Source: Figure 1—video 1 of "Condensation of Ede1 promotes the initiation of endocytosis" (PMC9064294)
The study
The authors use live fluorescence imaging of budding yeast (Saccharomyces cerevisiae) to study Ede1, an early-arriving protein of clathrin-mediated endocytosis and the yeast homolog of mammalian Eps15. They compare normal cells with mutants in which the balance between Ede1 and its partner proteins is changed.

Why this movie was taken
In normal cells tagged Ede1 marks endocytic sites at the plasma membrane. Earlier work had found that Ede1 can also gather into large, bright assemblies in some mutants, and this movie follows such a mutant over time. The cells are 3×ΔEA (yap1801Δ yap1802Δ apl3Δ), lacking three early endocytic adaptor genes. Ede1 is fused to EGFP at its own genomic locus; the single grey channel shows where Ede1-EGFP is, brighter meaning more of it. No drug treatment is mentioned. One panel, with a clock in minutes running from 0 to 60; about 121 distinct frames, so roughly 30 s apart if evenly spaced. Scale bar 2 µm. The display of the brightest objects may be saturated. The microscope and focal plane are not stated for this movie.

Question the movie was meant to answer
How do the Ede1-EGFP structures in these mutant cells behave over one hour?

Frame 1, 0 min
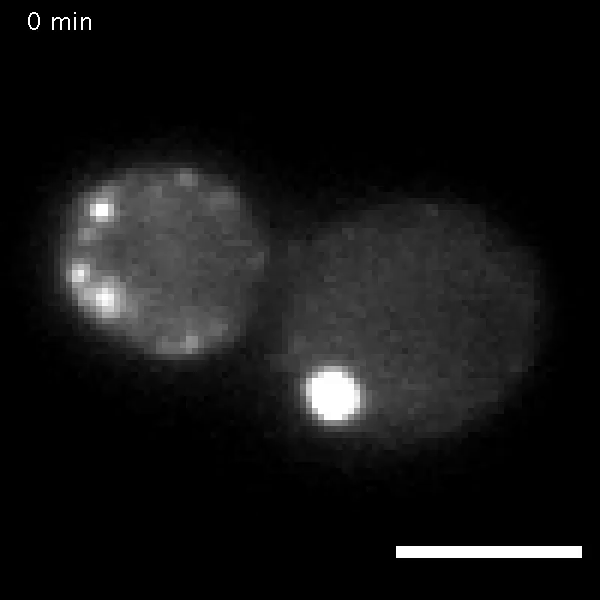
Ede1 is a multidomain scaffold that reaches the yeast plasma membrane early in clathrin-mediated endocytosis. Its EH domains bind NPF motifs in partner proteins, and its central coiled-coil and proline-rich region supports self-association. Normally, adaptors such as Yap1801/2 (the AP180 homologs) and AP-2, which needs its Apl3 subunit, link Ede1 to lipids, cargo and clathrin, so it spreads over many small, transient cortical patches. Without these three adaptors, Ede1 has fewer membrane partners, and the hour will test whether its surplus forms fixed aggregates or assemblies that grow, fuse, exchange material or dissolve.

Two touching cells, probably a mother and large bud or recently divided sisters, start in different states. The larger has concentrated Ede1 in one round body about 0.6 µm across beside the cortex near the junction; its true brightness is hidden by display saturation. Its cytoplasm is dim and its cortex nearly bare of patches, as expected if this body holds much of the Ede1. The smaller cell keeps more diffuse Ede1 and several cortical foci, the brightest at the pole away from its neighbour. These could be endocytic sites or young assemblies. The unequal cytoplasms suggest limited exchange between the cells. Roundness hints at a liquid-like body, but one frame cannot show it.

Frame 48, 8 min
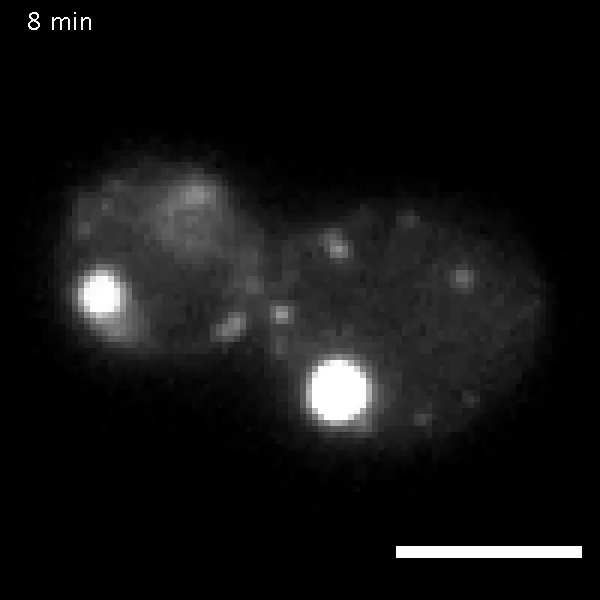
The smaller cell gathers much of its dispersed Ede1 into compact assemblies, the brightest at the pole away from its neighbour. A diffuse patch there at about 2 min meets a bright cortical focus, becomes an elongated, two-lobed body by 4 min, then a compact, nearly round one with a fading tail. On the cell's flank a dim disc also forms from about 3 min and shows rings by 5 min, as a second bright body out of focus would, so the polar body is probably not alone. Meanwhile the cytoplasm dims by at least a quarter and most cortical foci weaken, so growth by recruitment is more likely than bodies merely drifting toward focus, though focus may contribute. Rounding within minutes favours a liquid-like assembly, and without the adaptors Ede1 self-association probably dominates.

The larger cell keeps its body, which looks slightly wider, though saturation and focus limit that reading. Faint cortical foci come and go around it, probably endocytic sites, so the body does not capture all Ede1. By 8 min, foci also lie near the junction, possibly endocytosis redirected there late in division.

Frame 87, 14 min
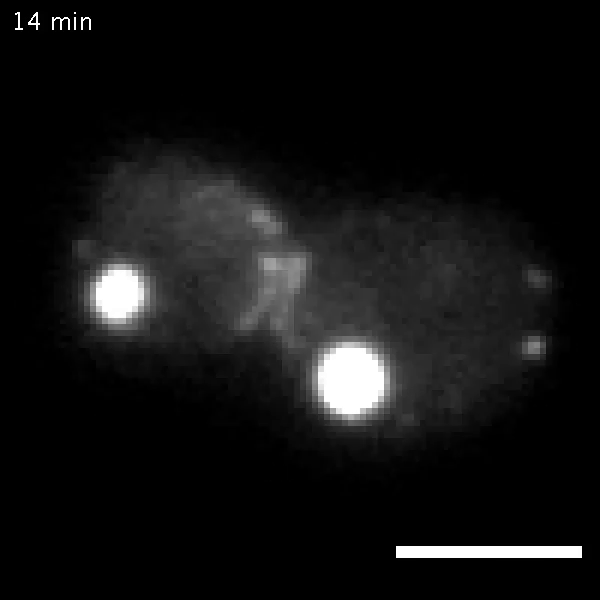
Both cells now send Ede1 to the division site. Scattered foci at the junction at 9-12 min give way to two short bands by 13-14 min, one along each cell's facing membrane. This supports late division over long-separated sisters: in other budding yeast work, clathrin-mediated endocytosis removes septum-building enzymes from the neck at the end of mitosis [PMC4957831]. Ede1 evidently still reaches the membrane without the three adaptors. It has no known lipid-binding ability of its own, so a remaining partner such as Syp1, which binds Ede1 and helps recruit it [PMC11451990], probably carries it there.

The big bodies persist meanwhile. The smaller cell's body loses its tail after about 11 min and is round by 14 min, probably by absorbing it. The larger cell's body is briefly oval at 10 min, then round and wider, from about 0.65 to 0.72 µm since 8 min, which fits a deformable, growing assembly, though motion or focus could mimic this.

The smaller cell's second, out-of-focus body keeps its concentric rings until 14 min and then blurs away. It could be moving further from focus or dissolving.

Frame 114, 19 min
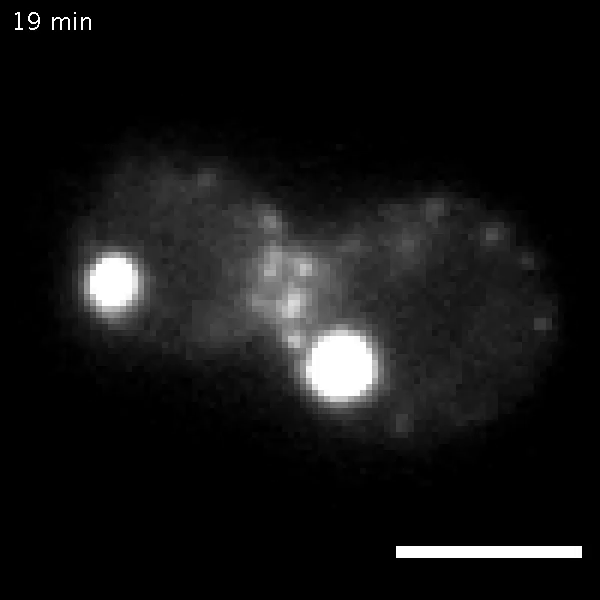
Both cells keep assembling Ede1 sites along the membranes at the division plane, probably endocytic patches recycling membrane and wall-building enzymes as the cells separate. The two bands stay distinct at 15 min, resolve into discrete foci by about 16 min, and form a brighter cluster by 19 min. The "bands" were therefore probably crowded sites blurred together, and the haze around the cluster may come from more sites above or below focus.

The larger cell also shows a compact bright focus inside its outline at 15 min, which spreads into a diffuse patch at 16-17 min and fades. It could be a small assembly moving through focus or a site on membrane above or below mid-cell. Elsewhere, fainter cortical foci come and go within a minute or so in both cells, as expected for endocytic sites, though focus shifts could hide some.

The large bodies stay nearly round and separate and shift by only about 0.2 µm, with no clear net growth. They may be near balance with the remaining soluble Ede1, but saturation would hide further gain or loss. Even foci right beside the larger body are not visibly absorbed, perhaps because remaining partners hold them at the membrane.

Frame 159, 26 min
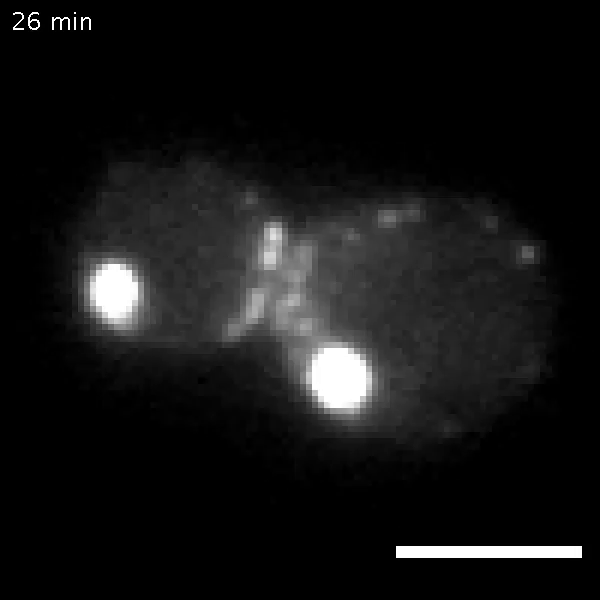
The larger cell briefly concentrates Ede1 at one cortical spot, showing an intermediate between faint endocytic sites and the large bodies. Faint foci and a diffuse patch shift along this stretch of cortex at 20-21 min, then a compact focus is bright by 22 min, holds its place at full brightness until about 25 min, and is dim at 26 min. It does not visibly join the large body. In wild-type mother cells Ede1 patches last about 95 s on average, some beyond 3 min [PMC11451990], so a long-lived endocytic site would fit. So would a small condensate that failed to outgrow its competitor and dispersed, perhaps the object that blurred away near here at 15-17 min. Movement through focus could also explain it.

The smaller cell's body gains a dimmer lobe at 24-25 min and is oval along the cortex by 26 min, as if it were deforming or absorbing a neighbour. The larger cell's body looks smaller only in the last image at 26 min, so focus is as likely as loss.

Both cells keep renewing Ede1 sites at the division plane. Their two rows now diverge at one edge, probably outlining facing membranes separated by septum wall.

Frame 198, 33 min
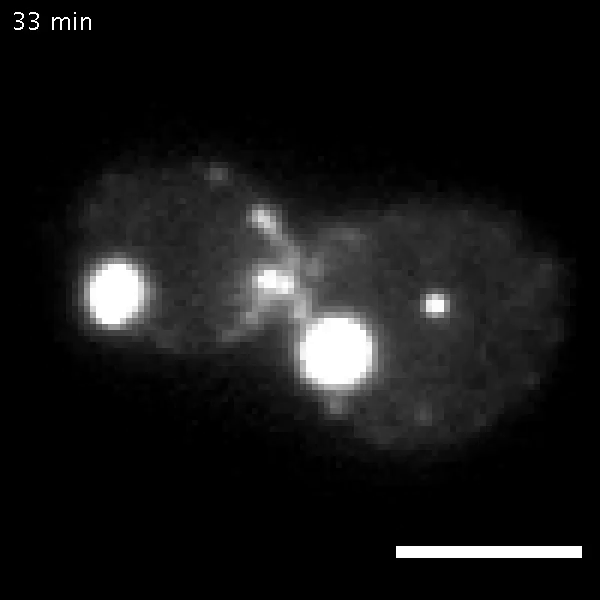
The larger cell concentrates Ede1 at a new spot away from its visible edge and from the big body: faint at 31 min, compact and very bright by 33 min. It may be a new condensate growing by recruitment, or an endocytic site on membrane above or below mid-cell; drift into focus could also explain it. If it is a condensate, one large body does not prevent another from starting.

The larger cell's body creeps along the cortex toward the division site, by about 0.2 µm since 26 min and about 0.5 µm since the start. It looks bigger again from 27 min and then steady, so its small size at 26 min was probably focus. It stays round while moving, and nearby foci remain separate. The smaller cell's body holds its place, swells while elongated to about 0.7 by 0.5 µm at 28-31 min, then becomes rounder, as if it had absorbed its lobe.

At the division plane, scattered sites give way to a much brighter clump on the smaller cell's side by 31-33 min, while the larger cell's side fades. It may be crowded endocytic sites or a small condensate forming there.

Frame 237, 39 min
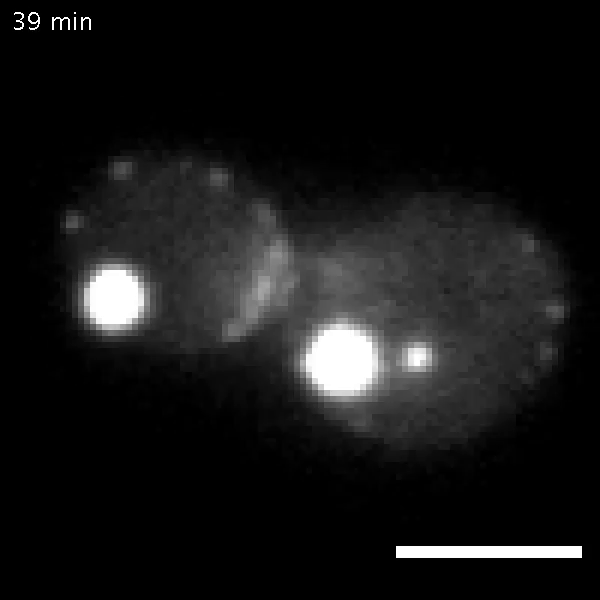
The larger cell now carries a second, mobile Ede1 assembly. Its new compact focus lasts all six minutes, assuming it is the same object, and wanders, lying 0.8-1.2 µm from the big body and at 39 min jumping about 0.4 µm toward it within half a minute. That mobility and lifespan favour a small condensate over an endocytic site, which would normally stay put on the membrane. Dimmer satellites surround it at 35-36 min and only one focus remains at 37 min, so they may have merged with it, dispersed or left focus. The pair stay separate even when close, so no fusion is seen.

Both large bodies bulge and recover: the smaller cell's at 34-35 min, the larger's most clearly at 34 min, when it stretches to about 0.9 by 0.7 µm toward the division site, and slightly at 37-38 min. Each looks round by 39 min, as if absorbing neighbours and relaxing. The larger cell's diffuse Ede1 brightens by about a fifth from 35 min, though out-of-focus light may contribute.

At the division plane the bright clump persists to about 36 min, long for a single endocytic site, then breaks into foci and a dimmer band along the smaller cell's membrane by 39 min. Small foci dot both distal cortices by then, so endocytosis may be returning to the general cortex as division ends.

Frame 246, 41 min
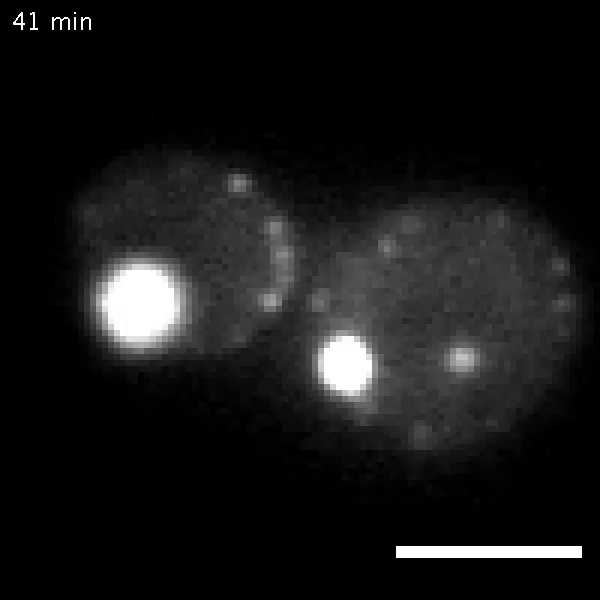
The two cells are probably completing separation. The smaller cell's facing membrane now curves away from its neighbour across a dark gap, and its Ede1 band resolves into a row of distinct foci. One of these brightens sharply at 40 min and is dimmer by 41 min, as a turning-over endocytic site might. The larger cell now has sparse foci around much of its cortex, supporting a return of endocytosis there, though the smaller cell's distal foci fade.

The large bodies change in opposite directions: the smaller cell's widens from about 0.7 to 0.9 µm, while the larger cell's narrows from about 0.8 to 0.6 µm and becomes slightly oval. Ede1 transfer between separating cells is unlikely. Rotation or tilting of the pair through focus explains this more simply, since spherical growth on that scale would need roughly twice the volume within two minutes.

The small mobile assembly dims and moves from about 0.8 to 1.2 µm from the larger body, still unfused. It may be losing Ede1 or leaving focus.

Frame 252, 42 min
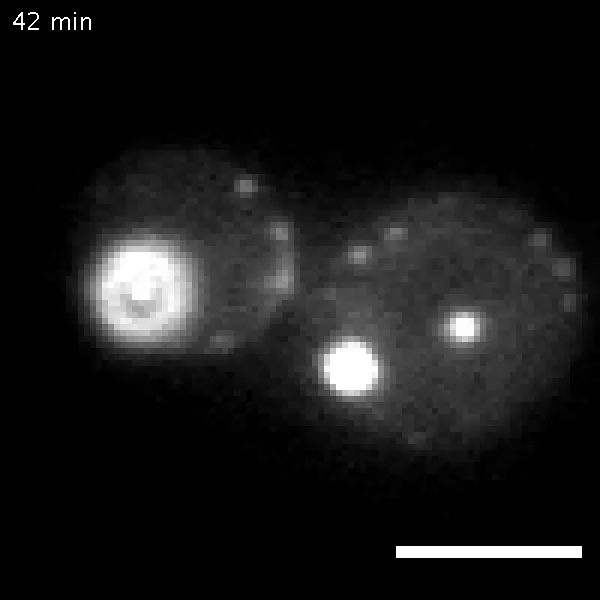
The smaller cell's Ede1 body is moving out of the focal plane rather than growing. Its outline spreads from about 0.9 to 1.1 µm while its interior drops below saturation and breaks into concentric rings around a bright centre, the pattern a defocused bright sphere gives. This makes the widening at 41 min mostly defocus too. A truly hollow body, or one enclosing other material, is possible but less likely.

The larger cell's body rounds up from its slight oval, at about 0.6 µm, so it still behaves as though it can deform and relax, although a shift in focus could do the same.

The small mobile assembly in the larger cell regains its brightness within the minute and moves about 0.35 µm, so its dimming at 41 min was probably focus and not loss of Ede1. It remains some 1.3 µm from the large body, unfused.

Cortical foci are still turning over: the smaller cell loses one distinct site from its facing membrane, while the larger cell shows clearer sites near the junction and around its distal cortex.

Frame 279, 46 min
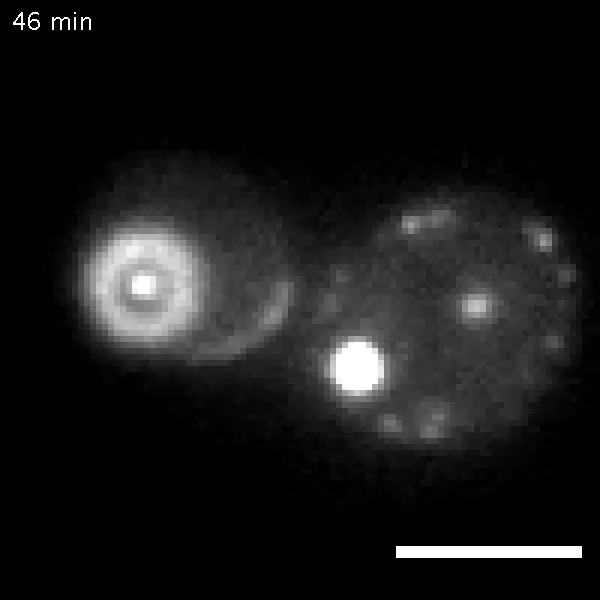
The larger cell now keeps most of its Ede1 sites away from the division plane, which strengthens the case that endocytosis is returning to its general cortex. A row of foci lines its facing membrane at 42 min and patches still flicker there at 45 min, but by 46 min these are faint, while brighter sites sit on its flanks and distal cortex.

Its large body stays about 0.6 µm wide. Dim tails spread from it along the cortex at 45 min and are gone by 46 min; they may be neighbouring endocytic sites, brief deformation or material being absorbed. The small assembly dims, recovers and dims again, ending about 1.4 µm away and still unfused. Such reversals fit movement through focus better than steady dissolution, though some loss of Ede1 is possible.

The smaller cell's body holds its concentric pattern from 43 min onward, supporting a lasting defocus. That would also help blur its facing-membrane sites into an arc, so their turnover is now hard to judge.

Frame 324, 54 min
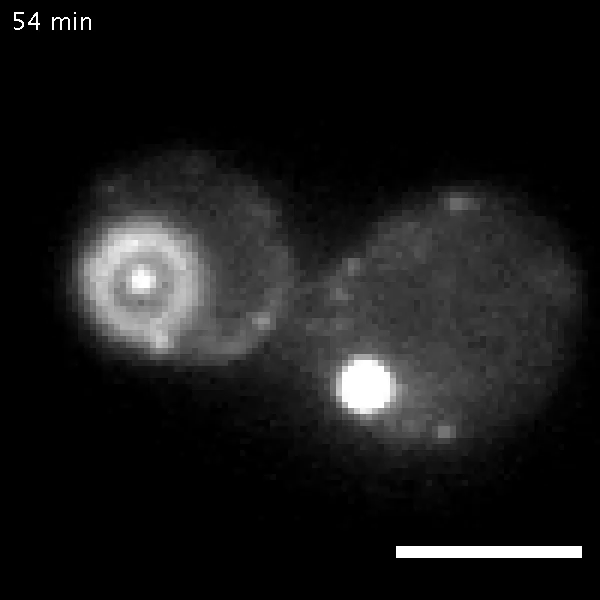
The larger cell's small Ede1 assembly vanishes in a way that suggests it met the large body. After about 21 minutes in view, assuming it is one object, it brightens at 47 min, stays compact while crossing the cell interior until 50 min, then turns broad and dim at 51-52 min, lying about 1.3 and then 1.0 µm from the large body. Half a minute later, at 53 min, it is absent and the large body has stretched to about 0.7 µm with a lobe on the side where the assembly lay. The lobe thins to a tail, and by 54 min only a faint haze remains beside a round body. Fusion fits this sequence, but contact was not caught, and the assembly could instead have left focus or dissolved while the body deformed on its own. Its lifespan and roaming strengthen the condensate reading over an endocytic site.

The larger cell renews sites along its flank near the junction through 53 min, then shows few at 54 min. The smaller cell's facing-membrane sites sharpen again at 52-54 min, so endocytosis there has continued, while its big body stays defocused.

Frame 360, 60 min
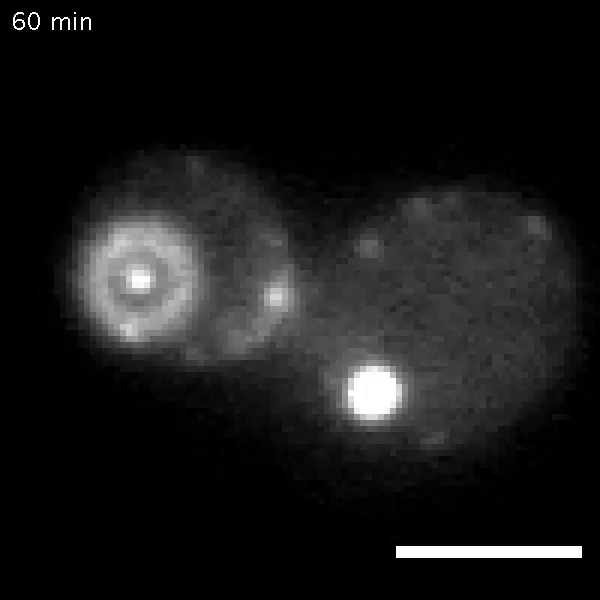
The larger cell's Ede1 body briefly becomes a joined pair and rounds up again, the most drop-like behaviour of the hour. At 57 min a second lobe as bright as the display can show lies about 0.4 µm from its centre, so the pair spans about 1 µm, and by 58 min one nearly round body of about 0.55 µm is back. This could be fission and re-fusion, or the lost small assembly or a bright cortical site touching the body; one image cannot decide. In the same study's two-colour movie of this mutant, a body appears to split beside an actin (Abp1) patch and re-rounds within about 10 s, so a single image would be all one expects here. At 59 min a streak beside the body is followed by a stretch toward the division site, which relaxes by 60 min.

The smaller cell keeps rebuilding sites on its facing membrane: separate foci at 56 min become a row by 58 min, while one focus near the contact point holds from 57 to 60 min and brightens. It may be a slow-maturing endocytic site or repeated initiation in one place. The larger cell's sparse cortex at 54 min was only a lull, since foci line its flank and distal cortex at 57-58 min before thinning again. The smaller cell's body is still defocused. Persistence, rounding and motion fit condensates; internal exchange remains untested.

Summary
Ede1 starts endocytic sites by binding membrane partners and also self-associates. Without three adaptors, it splits between short-lived membrane sites and lasting round bodies, probably because self-association gains weight. The larger cell holds one such body throughout. The smaller cell begins with brighter diffuse Ede1 and cortical foci, then gathers a compact body at about 4-8 min as its cytoplasm dims. A ringed disc beside it, seen until 14 min, is probably a second body out of focus.

Both cells keep building transient sites. These gather at the division plane from about 9 min, probably for membrane and enzyme recycling during cytokinesis, and include a bright clump at 31-36 min. From about 39-46 min the larger cell's sites spread back to its general cortex, while the smaller cell keeps rebuilding sites on its facing membrane to 60 min. A small mobile assembly appears in the larger cell at 31-33 min and wanders until 52 min. At 53 min it is gone and the large body carries a lobe on that side. At 40-42 min, as the cells seem to separate, the smaller cell's body widens into rings while the larger cell's narrows from about 0.75 to 0.55 µm, most likely because the pair tilts through focus.

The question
The movie answers this partly. The large Ede1 structures are persistent and round. One lasts the full hour (0, 19, 39, 60 min), and another apparently assembles within minutes (0-8 min) and then lasts. They shift position and repeatedly bulge or elongate before rounding (4-8, 24-33, 34-39, 53-54 min). At 57 min the larger cell's body is a joined pair that is nearly round again by 58 min. Liquid-like condensates would behave this way. Smaller foci meanwhile appear and vanish around them, so the bodies do not capture all Ede1.

Fusion is suggested by lobes and tails that disappear, most strongly at 53 and 57 min, but never resolved at half-minute steps. Internal exchange is untested. Saturation and focus hide true growth or loss: the larger cell's body widens from about 0.55 to 0.75 µm by 16 min, but its return to 0.55 µm at the tilt means much of that may be defocus. One pair of cells, without a wild-type comparison here, cannot show how typical this is.

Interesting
1. The smaller cell, probably the daughter, seems to make its own body around division instead of inheriting its neighbour's. Ede1 may cross a concentration threshold or respond to a cell-cycle signal. Confidence is moderate, since focus could contribute. Z-stacks with bud-neck and cell-cycle markers, plus altered Ede1 dosage, would test this.

2. The larger cell's small assembly roams for about 21 minutes, sometimes within 1 µm of the large body, before vanishing as that body gains a lobe; four minutes later the body is briefly double. Slow meeting followed by fast fusion would fit, and actin patches may pull bodies apart, as the study's Abp1 movie of this mutant suggests. Dispersal, loss of focus or removal by autophagy, which degrades Ede1 deposits when endocytosis is impaired [PMC11821514], are alternatives. Confidence is low to moderate, because depth is unknown and contact was not caught. Fast volumetric imaging with Abp1, membrane and autophagy markers would help.

3. Membrane sites persist close to a body without visible absorption, and the two cells redistribute them differently after division. Remaining partners such as Syp1 may hold Ede1 at the membrane, and daughters may keep recycling at the division site longer. Confidence is moderate for coexistence, low for the asymmetry. Photoconvertible Ede1, late coat and actin markers, and many mother-daughter pairs would test exchange, productive endocytosis and asymmetry.

